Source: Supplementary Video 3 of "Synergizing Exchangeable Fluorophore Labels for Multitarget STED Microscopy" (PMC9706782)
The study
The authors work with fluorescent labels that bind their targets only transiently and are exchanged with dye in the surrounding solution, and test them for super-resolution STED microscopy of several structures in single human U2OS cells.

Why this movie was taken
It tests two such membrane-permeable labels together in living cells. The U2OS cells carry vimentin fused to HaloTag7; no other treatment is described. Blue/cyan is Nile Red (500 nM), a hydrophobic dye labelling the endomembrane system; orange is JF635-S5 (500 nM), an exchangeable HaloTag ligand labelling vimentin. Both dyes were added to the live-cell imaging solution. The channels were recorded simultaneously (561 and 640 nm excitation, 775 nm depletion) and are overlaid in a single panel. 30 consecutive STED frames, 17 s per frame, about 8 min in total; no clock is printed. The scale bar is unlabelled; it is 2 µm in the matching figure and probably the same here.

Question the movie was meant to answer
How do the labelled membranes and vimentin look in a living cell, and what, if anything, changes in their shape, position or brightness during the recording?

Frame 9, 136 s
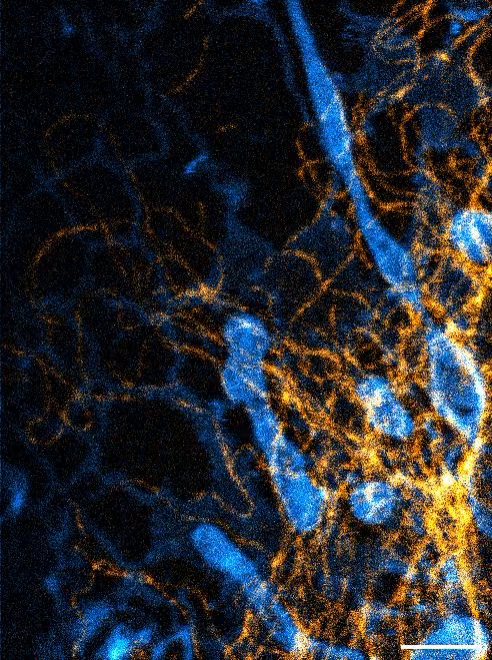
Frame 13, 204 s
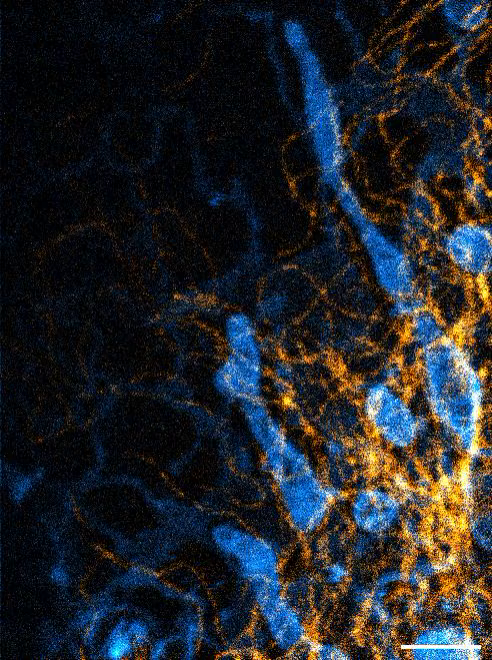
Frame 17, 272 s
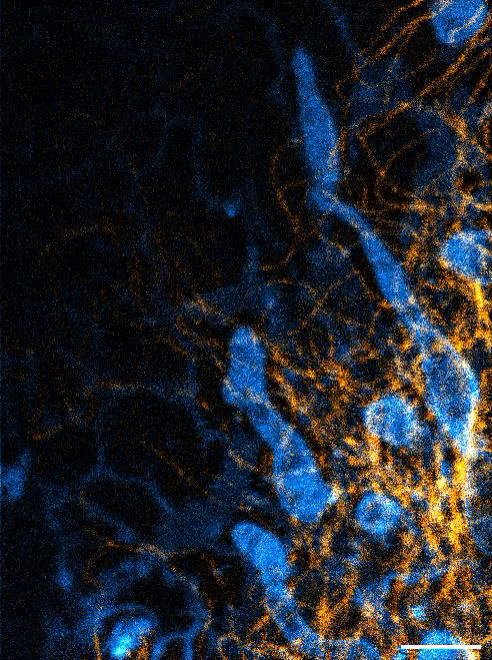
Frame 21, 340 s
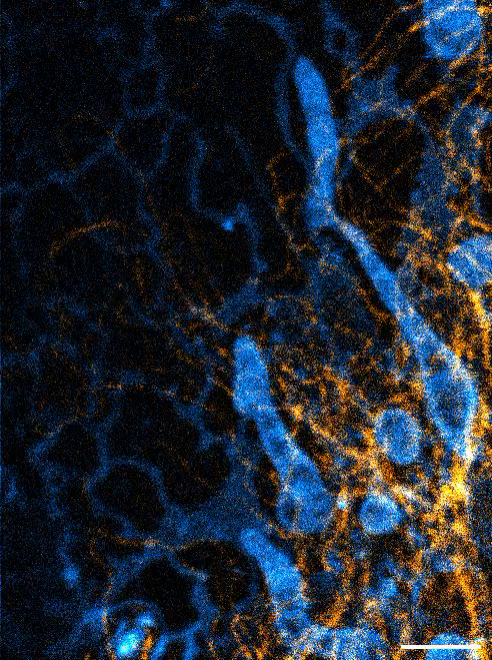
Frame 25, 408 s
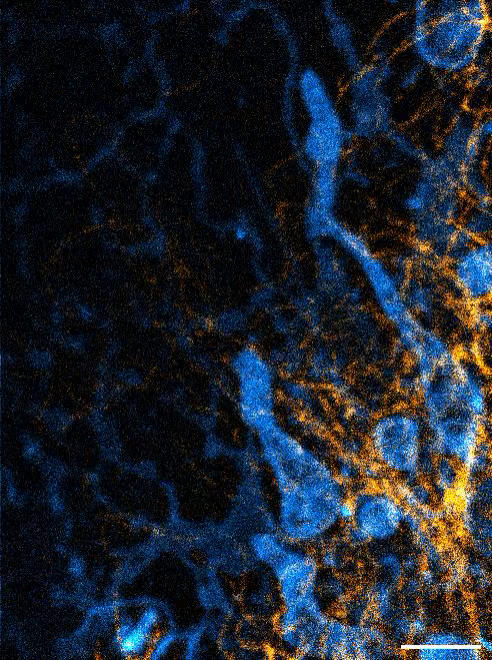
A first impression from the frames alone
Swelling stays confined to the inner part of mitochondria that still look continuous. Seen: in the long mitochondrion the inner segment becomes rim-bright from 102 s and holds two cavities by 442-459 s, while its outer part stays a slim, evenly Nile Red-filled spindle to 493 s, joined by a thin link. The flask repeats this pattern: a slim, even upper spindle sits above a broad lower half that is dim inside by 493 s. Known: an open matrix would be expected to share solute and pressure along a tube unless it is partitioned. Inference: the narrow links, internal partitions or inner-membrane breaks may isolate matrix compartments, or local contacts in the dense region may set where swelling starts. The inner-outer polarity is not explained by uniform light exposure alone.

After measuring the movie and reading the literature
Mitochondria swell mainly at one end during STED
In one filmed cell, two of two measured elongated mitochondria widened most at the end nearer the cell interior while the outer end stayed evenly stained; it resembles known light-damage shapes, and whether the ends are sealed off from each other was not tested.

The tests that would decide the first reader's idea, a matrix tracer across the link, a low-light control and 3D data, cannot be run on this movie. What can be checked is shape.

Two of two measured elongated mitochondria, in one cell, end up lopsided. In the long one, the end in the dense vimentin mesh grows from about 0.98 to 1.47 µm by 102-136 s, with a core 20-38% dimmer than its shell through frame 22; later it holds several cavities divided by bright bars and the measured ratio scatters. Its outer end remains evenly stained. In the flask, the lower part grows from about 1.0 to 1.8 µm while the upper part thins from 1.10 to 0.85 µm. The flask's dim interior is mostly a by-eye finding; the measured ratio reaches only 0.84-0.93 at the end. A third tube partly fits by eye.

The word "confined" is too strong. The outer spindle also widens by about 30%, and the middle stretch beads and briefly dims. This is graded beading, strongest at one end. A hollow tube as narrow as the outer spindle would have shown a deep central dip, so that part does keep membrane in its core.

The argument that an open matrix should swell evenly does not hold: equal pressure in a tube of uneven width and cristae content can still enlarge one part. Partition remains possible, since contiguous mitochondria can share potential without mixing matrix proteins, but it is untested.

The best reading is light and dye damage, itself inferred. The nearest paper opened, PMC11853634, shows laser-excited red dyes producing wide and narrow stretches in continuous mitochondria, with intact double membranes and cristae missing from the centre of only the widest parts. Its pattern is periodic and reversible; this one is one-sided and did not reverse. Swelling within ten STED frames is also known with a more phototoxic dye.

The direction is left over. Swelling ends have more vimentin signal than outer ends, but the equally vimentin-rich middle segment swelled far less. Starting width explains the long mitochondrion but not the flask. Position, thickness and vimentin cannot be separated with two organelles, and no other movie shows mitochondria over time.

The passages of the source paper found by keyword do not discuss this. Figure 2D shows the end state without comment; the panel is labelled 140 s but resembles frame 29, or 476 s at 17 s per frame, so absolute times are uncertain. Laser settings were not available.

Verdict: a real, modest pattern in one cell, a new case of a known kind.

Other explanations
Probabilities are for a contribution and may overlap.
1. Matrix partition or septa (about 15%). Needs photobleaching or photoactivation of a matrix marker; not possible here. For: contrast across a thin link; bright bars between cavities; contiguous mitochondria can share potential without mixing matrix protein (PMC3981180); cristae can fail independently (PMC6856616). Against: the outer end widens too, and the premise is weak, since equal pressure need not give equal widths in a tube of uneven width and cristae content (physical inference).
2. Local trigger in the dense region (about 15%). For: red excess at frame 1 about 66 around the inner end vs 16 around the outer spindle; 57 vs 26 around lower vs upper flask. Against: the middle segment has the same red excess (67) but swells far less; measured at fixed positions; confounded with cell thickness and distance from the nucleus; red includes some Nile Red display colour.
3. Focus or height as the main cause (about 10%). For: single plane; dense region probably thicker. Against: outlines widen 60-80%, rims stay sharp, and a hollow 0.8 µm tube would have been detected. No z data.
4. Separate overlapping organelles (about 10%). For: single plane, thin link. Against: contour followed frame to frame.
5. Bleaching or display scaling (under 3%). Against: both ends differ within the same frame.

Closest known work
NEAREST: PMC11853634 (passages opened). Laser-excited red dyes cause beaded mitochondria with expanded and constricted regions; tomography shows intact membranes and cristae missing only in the centre of the most expanded regions. Same: uneven expansion, hollow wide parts, continuous outline. Differs: fibroblasts, periodic, reversible; here U2OS, STED with Nile Red, one-sided, not seen to reverse. Left as new: only the shared direction in 2 of 2 measured organelles of one cell.
PMC9907107 (opened): STED swelling after 10 frames with a phototoxic dye; no polarity in the passages read.
PMC12211560 (opened): recounts STED photodamage turning tubules into spheres with cristae loss.
PMC13627768 (opened): pearling review; focal enlargement without periodicity should be called swelling or indeterminate; uneven cristae could shift neck positions.
PMC3981180 (opened): electrical coupling without matrix exchange.
PMC6856616 (opened): cristae within one mitochondrion can differ in potential.
PMC7382495 (opened): STED dye, no matching result in the passages.
PMC12586885 (pearling mechanism): tried, not in the open collection.

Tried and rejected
Perpendicular-profile widths failed in the late bulge because cavities broke the profile; replaced by filled masks. The core/shell index misses off-centre cavities in the flask, so its near-1 values there are not used as proof of even filling. 'Only wide parts hollow out': fits nothing under 1.0 µm being reliably hollow, but the flask at 1.35-1.5 µm had no central dip. 'Thickest part swells first': fits 1 of 2. 'More vimentin means more swelling': fits end-to-end comparisons but not the middle segment. Volume transfer between parts: not claimed, because the proxy depends on where the neck is placed and the tip is out of frame early. 'The link narrows steadily': not borne out by a check.

